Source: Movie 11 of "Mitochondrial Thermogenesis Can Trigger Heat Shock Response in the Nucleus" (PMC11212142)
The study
The authors treat cultured mammalian cells with FCCP, a protonophore that lets protons into the mitochondrial matrix and uncouples respiration from ATP synthesis. They ask whether heat made by mitochondria affects other parts of the cell, using heat shock factor 1 (HSF1) as a reporter. HSF1 was already known to gather into bright nuclear spots (foci) under external heat stress.

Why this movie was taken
It is the low-oxygen arm of a test that varies the oxygen available to mitochondria; a separate arm uses 20% O2. HEK293T cells stably expressing HSF1-EGFP (green, showing where HSF1 is) were kept at 1% O2 for 2 h, then given 100 µM FCCP, still at 1% O2, and imaged live by confocal microscopy. Single panel, one green channel. The printed clock runs from 0 to 31 min, about 1 min per frame; whether 0 min is exactly when FCCP was added is not stated. Scale bar 100 µm. A red box marks a region; its purpose is not explained.

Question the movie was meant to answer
Under low oxygen, does the distribution of HSF1-EGFP change over time after FCCP, and if so, how, when and in which cells?

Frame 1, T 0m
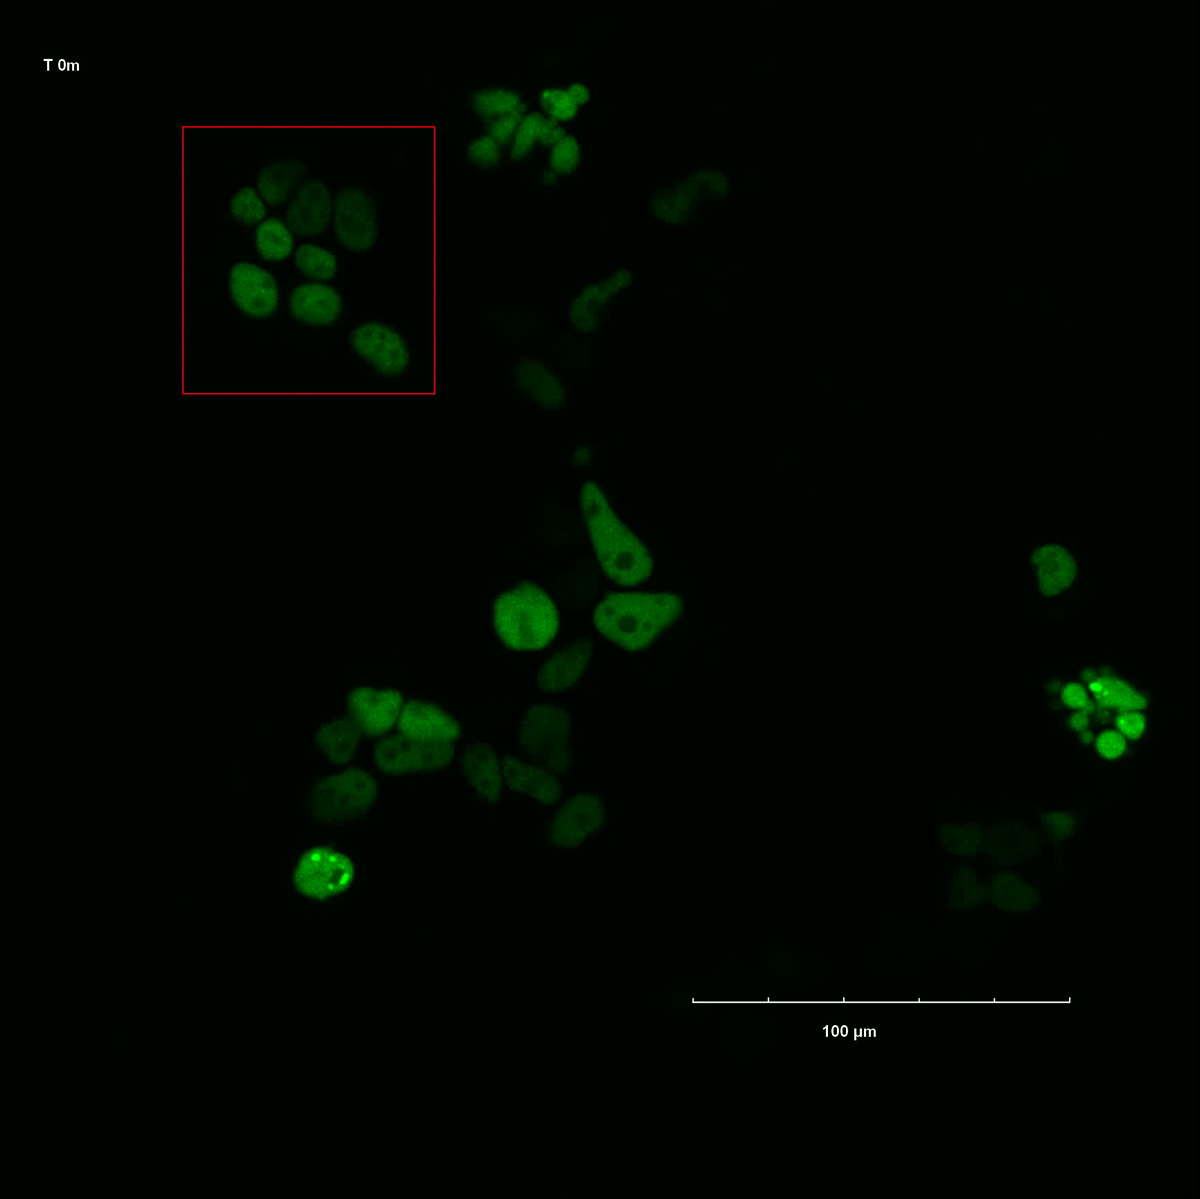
HSF1 in these HEK293T cells is mostly nuclear and diffuse, the distribution expected when few cells are mounting a heat shock response. HSF1-EGFP fills most nuclei smoothly, leaving dark round holes that are probably nucleoli, and its level varies widely from cell to cell, as expression often does in a stable line. In other work, unstressed HSF1 is held largely as an inactive monomer by chaperones; proteotoxic stress frees it to trimerise and bind DNA, and in human cells it gathers into nuclear stress bodies, largely on satellite III repeats.

FCCP carries protons into the matrix, so respiration runs fast and its energy is released as heat instead of ATP. That respiration needs oxygen as electron acceptor, so 1% O2 should test whether any HSF1 response depends on it, although FCCP also drains ATP and acidifies cells.

The baseline is not uniform. One bright nucleus in the lower cluster already holds several large foci, so its response cannot be credited to FCCP with confidence. A rounded cell nearby shows a dim central bar, probably a metaphase plate excluding HSF1. The bright, fragmented cell at the far edge is probably dying, so its bright spots are poor evidence of heat stress. The boxed nuclei are without clear foci.

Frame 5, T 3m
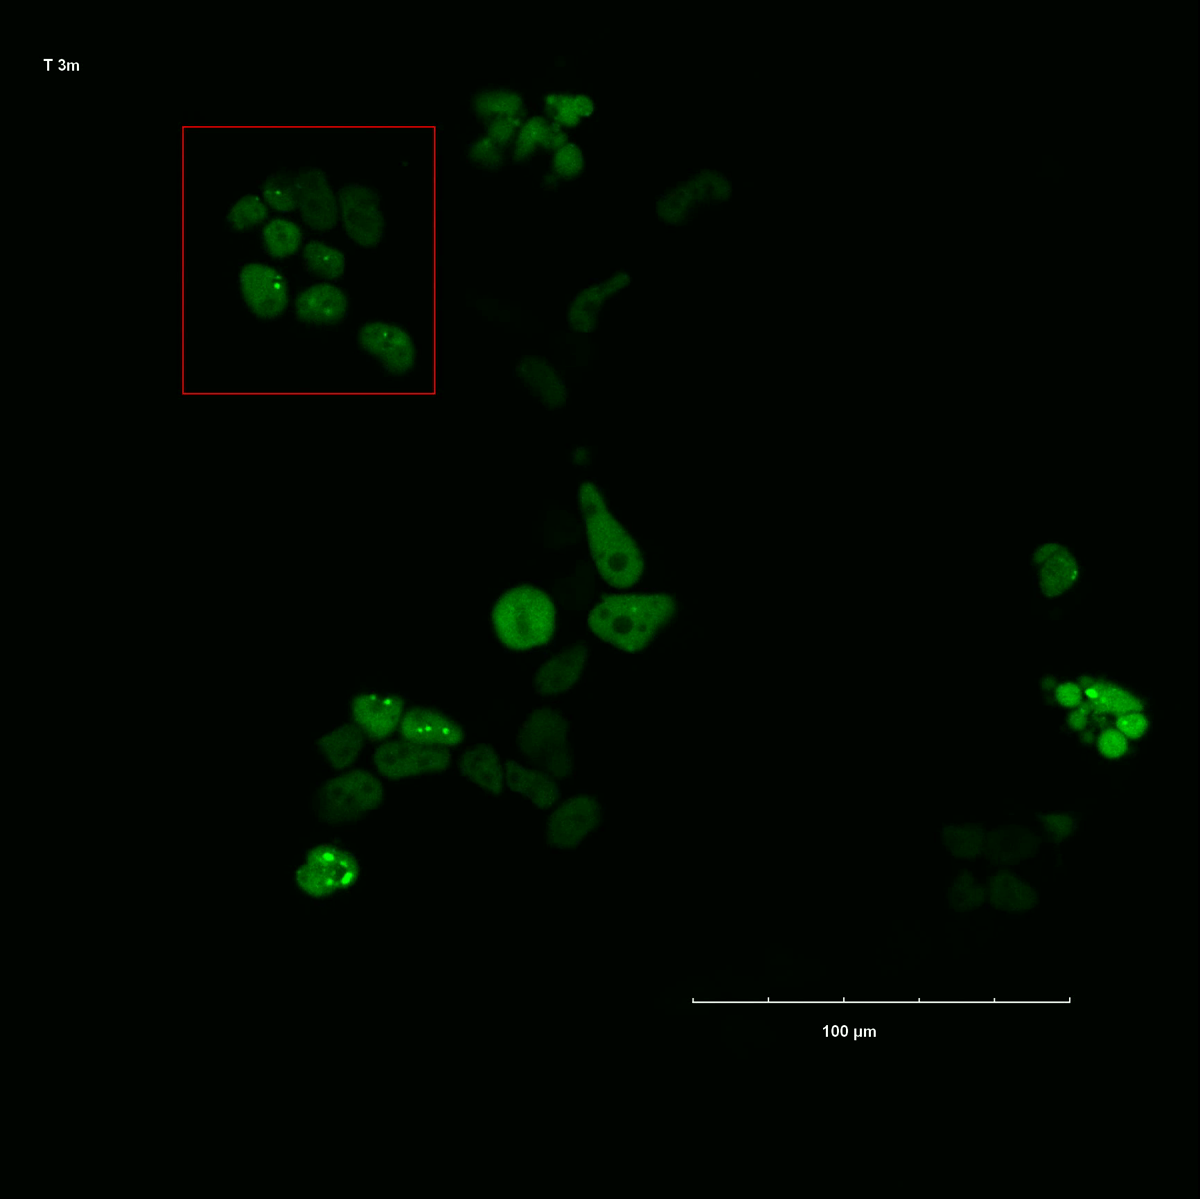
HSF1 is starting to condense into nuclear foci in a subset of cells, even at 1% O2. A faint spot appears first in the largest bright boxed nucleus while the clock still reads 0 min. The two bright neighbours in the lower cluster follow by 1 min, and by 2-3 min most of the brighter boxed nuclei hold one to several foci, the brightest about three times the surrounding nuclear signal. This speed points to existing HSF1 relocating rather than new synthesis; in heat-shocked HeLa cells such foci need both HSF1's trimerisation and its DNA-binding domain (PMC3704536). Most HSF1 remains diffuse.

The response is uneven. The dim cell above the fragmented one, smooth at 0 min, gains a pair of bright edge spots by 2 min, so high HSF1-EGFP is not required. The angular cell shows only tiny specks, while its elongated neighbour, the probable metaphase cell and most dim nuclei have no clear foci. The nucleus that was focal at the start keeps its large foci.

Low oxygen therefore does not block the onset. Enough may remain for uncoupled respiration: HEK293 respiration is half-maximal near 0.05-0.06 kPa O2 (PMC7072730), and 1% is about 1 kPa. ATP loss or acidification may contribute; this arm alone cannot separate these.

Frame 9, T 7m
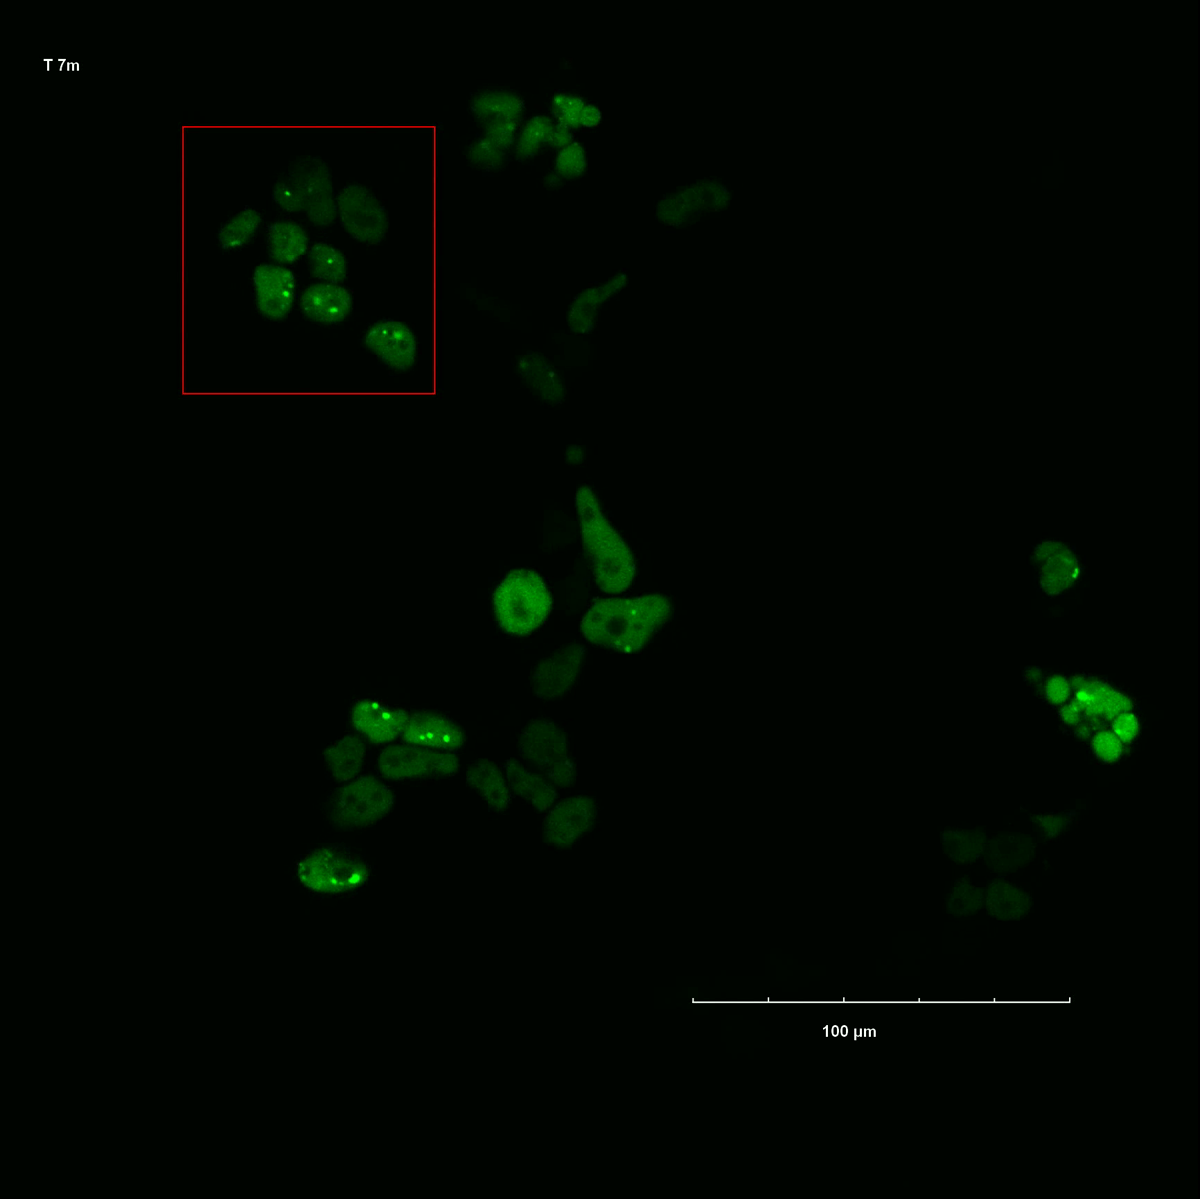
HSF1 keeps condensing at 1% O2, mostly through growth of sites already started, while a few more cells join. In the boxed group, foci become brighter and rounder against a still-diffuse pool. The two bright neighbours in the lower cluster keep about the same few foci, which enlarge, as expected if HSF1 keeps loading onto a limited set of chromatin sites, probably satellite repeats.

The angular cell's specks have matured into distinct foci, so it was a slow responder rather than a non-responder. A dim nucleus between the box and the elongated cell gains small spots from about 5 min, so high HSF1-EGFP is not strictly required. Yet several similarly dim nuclei in the lower cluster, and the brighter elongated cell, stay diffuse, suggesting that cells differ in stress or threshold.

The probable metaphase cell changes shape and shows only faint, transient central specks. The nucleus with initial foci flattens and its pattern shifts, which may partly reflect the optical section.

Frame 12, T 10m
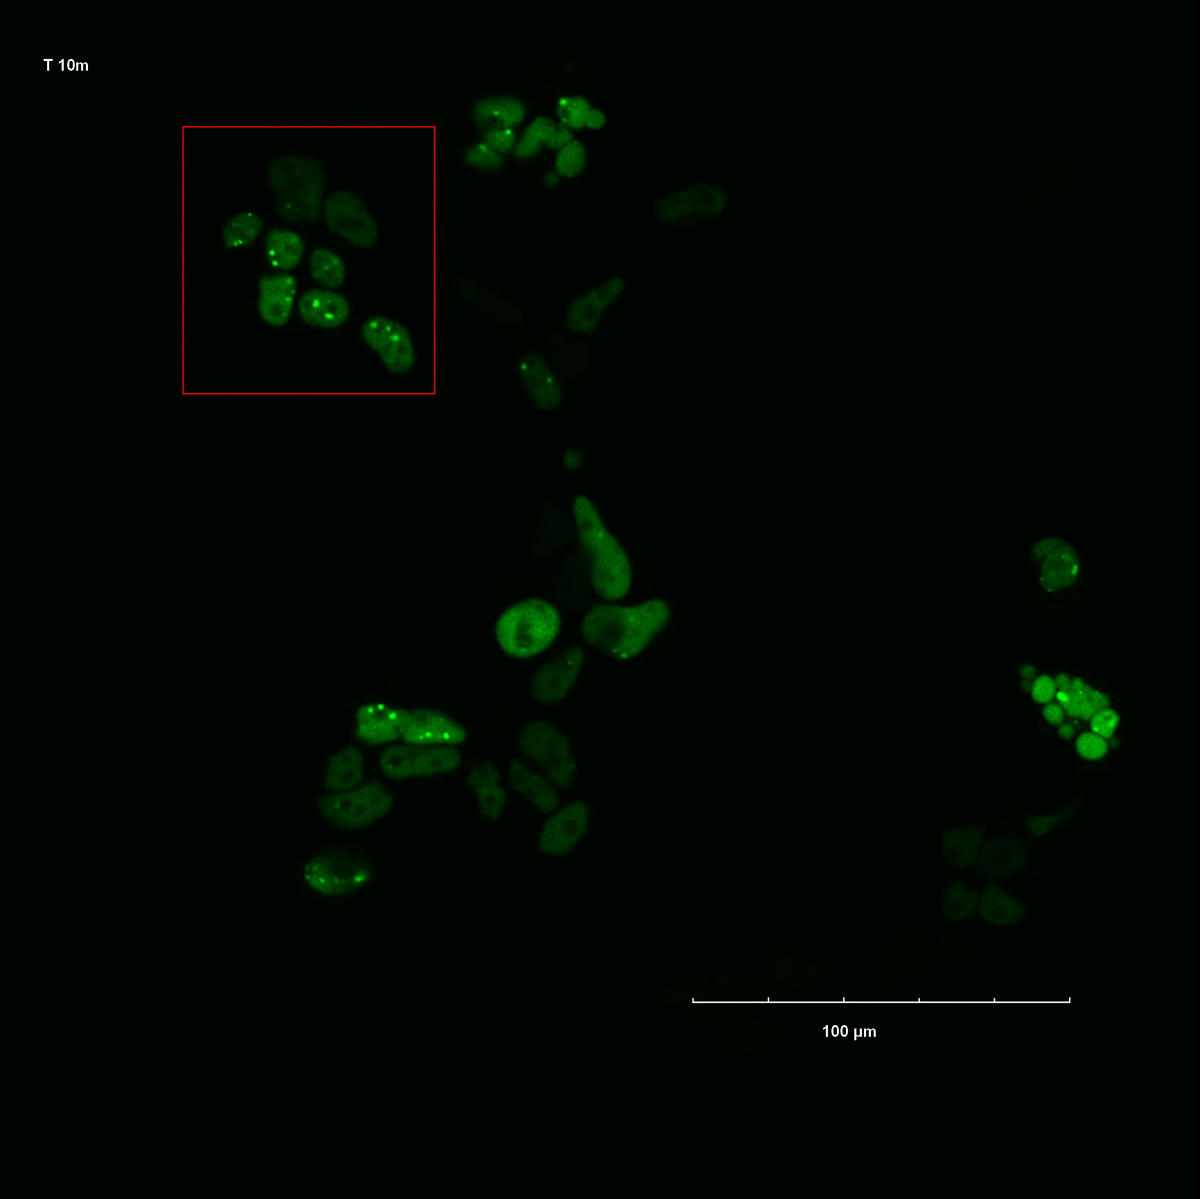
HSF1 condensation is still spreading under 1% O2, now into slower cells, while early responders add sites. In the box, a nucleus that was only grainy at 7 min forms distinct foci by 9-10 min, and the outlying nucleus gains foci. In the lower cluster, the left of the two bright neighbours goes from two clear foci to three. A bright group beside the box, outside it, also develops foci at 9-10 min. The dim nucleus near the box keeps its two spots, now sharper, which fits continued HSF1 loading at fixed chromatin sites.

Several seemingly diffuse cells prove to hold HSF1 foci too. By 10 min the elongated cell shows one distinct spot, the dim nucleus below the angular cell a small one, and two dim nuclei under the bright neighbours a spot beside a nucleolus-like hole. Because the optical section shifts at 9-10 min, some may have formed earlier out of view; the smooth cells are therefore not proven non-responders.

The probable metaphase cell keeps its dark bar and forms no stable foci; in mouse stem cells HSF1 is likewise excluded from mitotic chromosomes (PMC10250243). Fading of the initially responding nucleus and half of the angular cell fits that shift and is weak evidence of recovery.

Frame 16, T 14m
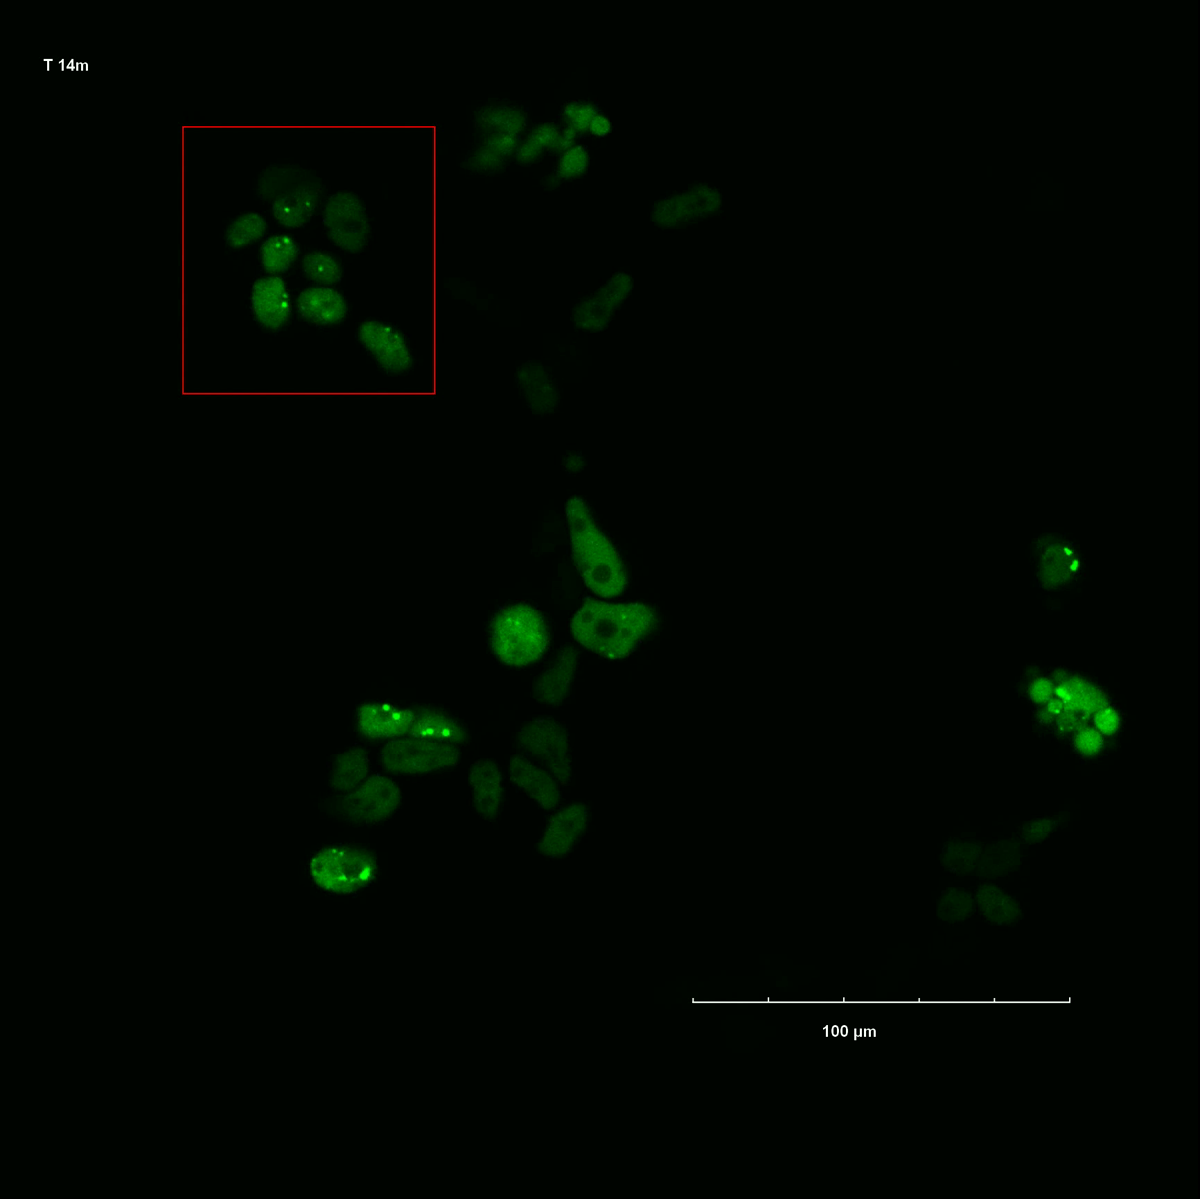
HSF1 stays condensed in the established responders, but recruitment of new cells is not evident at 1% O2. From 12 to 14 min, once the optical section has shifted, the two bright neighbours in the lower cluster hold steady at two and three main foci, and the angular cell keeps small ones. HSF1 has probably neared a balance between binding and release at these chromatin sites.

Many separated cells change together between 11 and 12 min, so the lost spots in the dim nucleus near the box, the blurring of the bright group beside it and the fewer foci in several boxed nuclei cannot be read as recovery. The elongated cell loses its single focus, still clear at 11 min, at the same step as its nucleolus sharpens, so it is a weak responder seen at a new level rather than a cell that never responded. The dim cell above the fragmented one now shows a second intense body, probably also brought in by the shift. The initial responder's foci are bright again, so its earlier fading was probably optical too.

The probable metaphase cell loses its dark bar and looks grainy, probably a section off the plate, though mitotic progression is possible. In the box, foci near the large dim nucleus now clearly lie in a smaller nucleus overlapping it.

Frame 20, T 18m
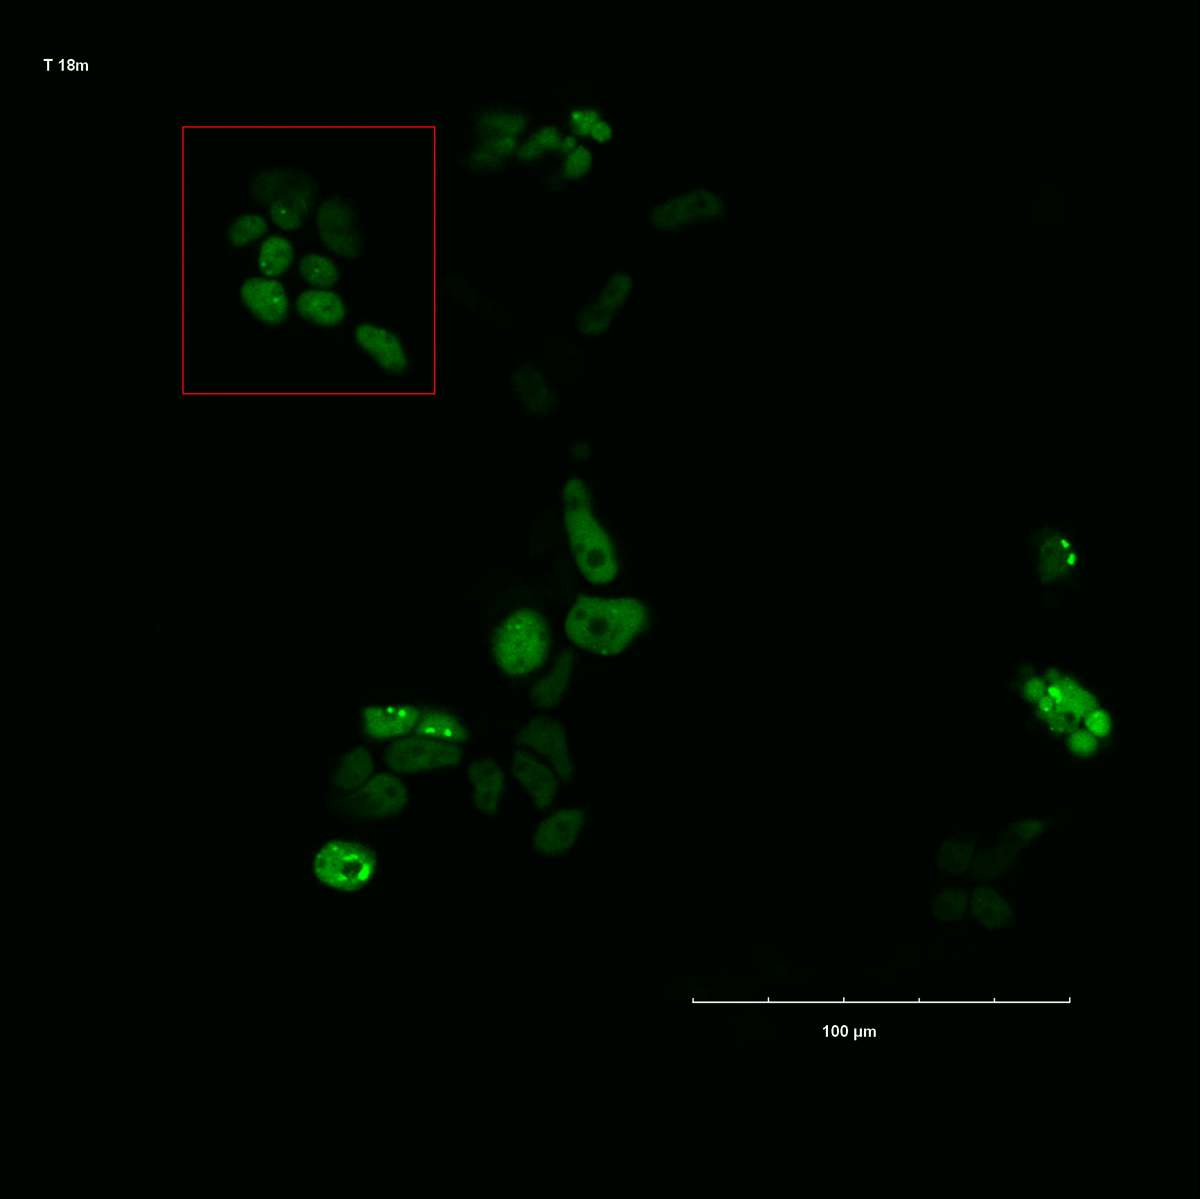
HSF1 foci are weakening in many responders while persisting in others, so the response at 1% O2 is diverging between cells. In the boxed group, foci that were crisp at 14 min fade over several minutes. By 18 min the outlying nucleus is nearly smooth and others keep only small or faint spots, while the diffuse pool remains. The angular cell likewise retains only tiny specks. The two bright neighbours still hold their main foci, which argues against field-wide bleaching.

HSF1 may be leaving its chromatin sites in the weaker responders, perhaps because limited oxygen cannot sustain uncoupled respiration and its heat, or because chaperones recapture HSF1. Nuclear outlines in the box also change, so a shifting optical section remains a serious alternative.

The initial responder shows larger clumps beside a dark nucleolus-like region at 18 min, but this one-frame jump may be optical too. The elongated cell and most dim nuclei stay diffuse, and the probable metaphase cell remains grainy, with no sign of division.

